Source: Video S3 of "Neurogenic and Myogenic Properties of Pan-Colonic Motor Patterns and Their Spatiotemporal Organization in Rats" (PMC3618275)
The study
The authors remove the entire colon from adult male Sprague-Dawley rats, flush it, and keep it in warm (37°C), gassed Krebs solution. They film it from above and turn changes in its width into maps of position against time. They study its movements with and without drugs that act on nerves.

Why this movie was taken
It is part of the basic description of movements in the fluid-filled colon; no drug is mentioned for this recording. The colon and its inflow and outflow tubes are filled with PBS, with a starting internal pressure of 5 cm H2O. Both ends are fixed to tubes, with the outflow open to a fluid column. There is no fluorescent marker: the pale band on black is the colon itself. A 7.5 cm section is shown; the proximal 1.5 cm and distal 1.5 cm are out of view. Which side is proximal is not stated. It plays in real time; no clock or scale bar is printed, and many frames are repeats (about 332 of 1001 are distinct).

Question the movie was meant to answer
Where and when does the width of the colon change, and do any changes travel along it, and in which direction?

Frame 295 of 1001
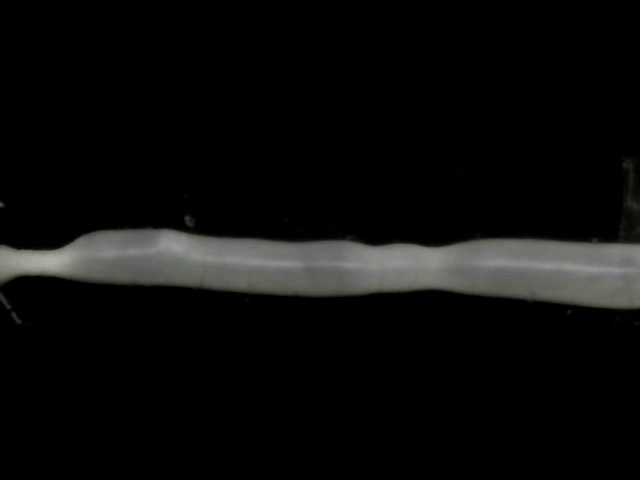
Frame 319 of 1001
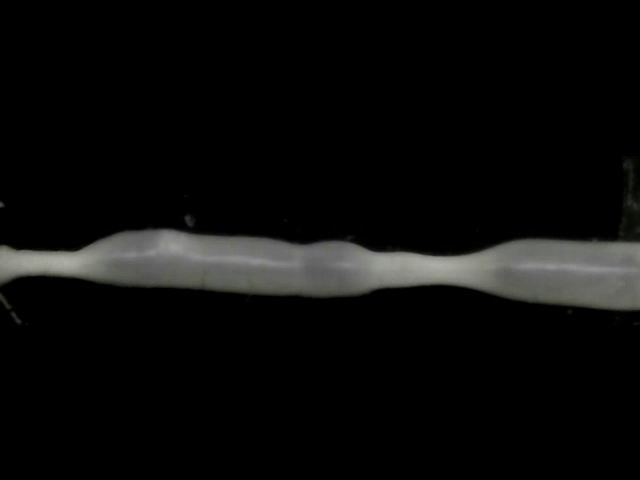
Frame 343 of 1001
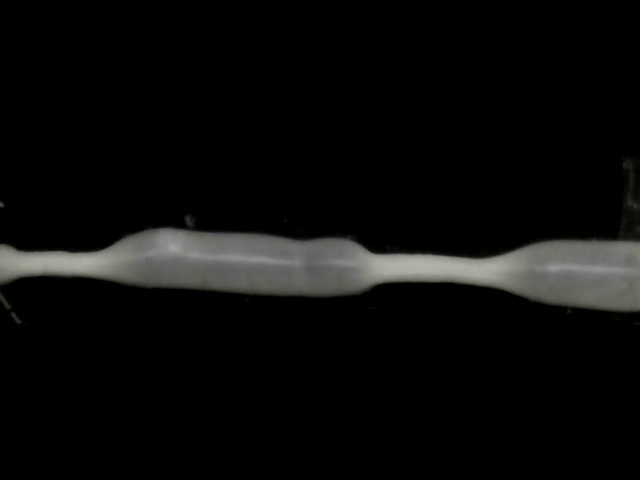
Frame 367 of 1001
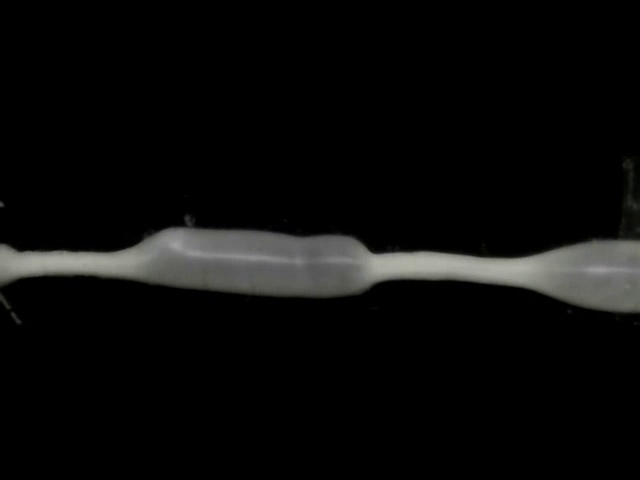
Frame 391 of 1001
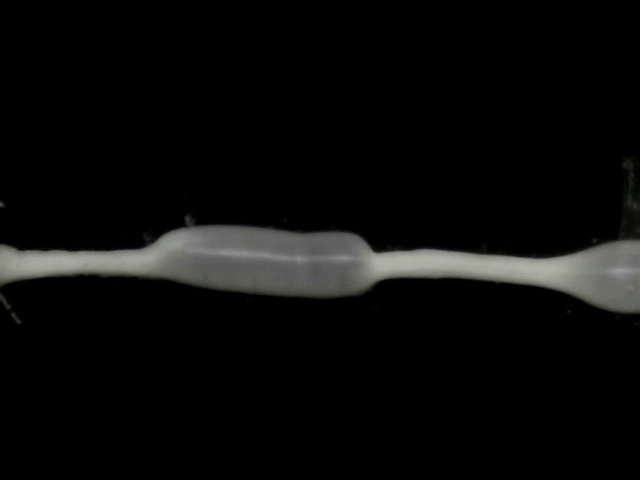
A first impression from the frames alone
A segment about 8 mm long is skipped by both contractions, and its near border is visible long before the first front arrives. Frames: the second contraction never spreads back past this segment's far border. The first contraction's final ring (frames 628-634) stops at its near border. A slight indentation and a change in wall translucency already mark that near border, within about 1 mm, in frames 314-367, when the fully narrowed front is still roughly 20-25 mm away. A shallow dip is still there at frame 1000. Throughout the episode this wall stays the most translucent and does not form a ring, while muscle on both sides contracts. The notes treat it as passive trapped fluid. Inference: it may be a discrete module held relaxed by inhibitory nerves, or one with low excitability, so that its borders set where the fronts stop. A passive explanation is that the fluid load was simply greatest there.

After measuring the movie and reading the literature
Skipped colon stretch contracts normally in sister movies
A short stretch of rat colon is spared by two simultaneous contractions in one movie, but the same stretch, in what appears to be the same colon, contracts fully in 3 of 3 contractions in two other movies, so it is not a fixed non-contracting module.

What cannot be tested comes first: the cause of the sparing needs pressure, voltage or drugs, and this movie gives only width, for one event in one colon. That width can be tested against the sister movies, and there the proposed module fails.

In this movie two contractions run along the rat colon at once and the wall between them stays open. The sparing is real: columns 309-356 (about 5.5 mm) never drop below 90% of resting width. While the contractions advance, this part behaves like the wall just upstream; incoming fluid widens both to about 66 px. Later the upstream wall narrows below rest (42.8 px) but the spared part returns only to rest (52.8 px), so passive filling is not the whole story.

The early border has two components. The darker wall is present from frame 1, and at about the same place in S1 and S2, so it predicts nothing; compression sharpens its edge. The small dip is genuine (3.3 px, noise 0.21 px) and isolated, but follows the start of the second contraction and fades as the wall fills. The first contraction's clear front faded about 14 mm short of it.

S1, S2 and S3 appear to show the same colon: same pale patch and dust speck, profile correlation 0.61-0.80 against 0.01-0.43 in controls. This is inferred. In 3 of 3 contractions in S1 and S2 the supposed module contracts, to 23-28 px, and S2 spares another stretch. Both refutation conditions set by the first reader are met. A fixed module is excluded for this colon, if identity holds; a transient inhibitory hold is not.

A weak lead remains. The near border is where S2's second contraction begins, and in S3 it dips early and holds a late ring. Against a favoured focus: S1 shows none in 2 contractions, the S3 second contraction starts elsewhere, and late rings form at other spots too. A stiff ring is also possible.

The source paper names the event a tandem contraction, with relaxation anal to the first contraction, which ends in mid colon while content flows in and back. Fig. 1c plots this episode, and the next contraction there looks continuous. The main observation is therefore in the paper, and the module interpretation is not supported.

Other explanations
The rivals overlap, so the figures need not sum to 1. 1. Fixed module of low excitability that sets where fronts stop (first reader): predicts repeat sparing; against it 3 of 3 contractions through the segment, and the next LDC in Fig. 1c looks continuous across it (by eye). About 0.03. 2. Transient inhibitory hold of this segment: fits sparing and tone difference; the needed test (pressure plus diameter, voltage, or NO/P2Y1 block) cannot be run here. About 0.25 as a contribution. 3. Fluid load simply greatest there: upstream was equally distended (66 and 66 px) yet later narrowed. About 0.15 alone. 4. Compression or lighting edge: explains part of the sharp brightness line, not the 3.3 and 9 px width dips. About 0.05 for the whole. 5. Near border is a favoured focus: for it, S2's second contraction starts there (x=300-308 at frames 339-341, against 347 at x=280 and 351 at x=340) and the S3 dip is isolated; against it, S1 0 of 2, the S3 second contraction starts at x~380 and 440 instead, and late rings also form elsewhere. About 0.25. 6. Stiff or tethered ring that widens less: fits the early 3% dip, less well the S2 focus and late ring; not testable here. About 0.25.

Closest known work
Nearest: PMC3618275 (source, opened): same event, named and plotted; left over is only the measured 5.5 mm subsegment and its contraction in 3 of 3 other episodes. PMC3997013 (opened, passages): rabbit distal colon; separates passive dilation from active relaxation using pressure plus diameter, and notes that contractions often start at 'seemingly unremarkable points' with inhibition at the site beforehand; no simultaneous pair or landmark test in the passages read. PMC3622892 (opened, passages): the same states in rabbit colon; shows why diameter alone cannot settle the cause here. PMC8355373 (opened, passages): mouse; excitatory and inhibitory inputs reach distal colon long before the front; no skipped segment in the passages read. PMC4385894 (opened, passages): isolated rat proximal colon; no skipped segment seen. PMC11101669 (opened; no match for tandem, interrupted or skip).

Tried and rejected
Codec as the whole cause of the border: only partial; no dominant block comb in resting profiles. Brightness as early warning of the stop: rejected, band present at rest in S1-S3. Fluid load alone: rejected, upstream equally distended but later narrows. Small S1 dips found by the scan at x=299 (-1.5 px, frame 805) and x=289 (-1.8 px, frame 2143) were not counted as foci, because each falls at the end of the scan window as the front arrives. S4 as replicate: different view; used only as a control for colon identity. Searches found no paper on a skipped segment or recurring focus in tandem contractions; they match titles and abstracts only.

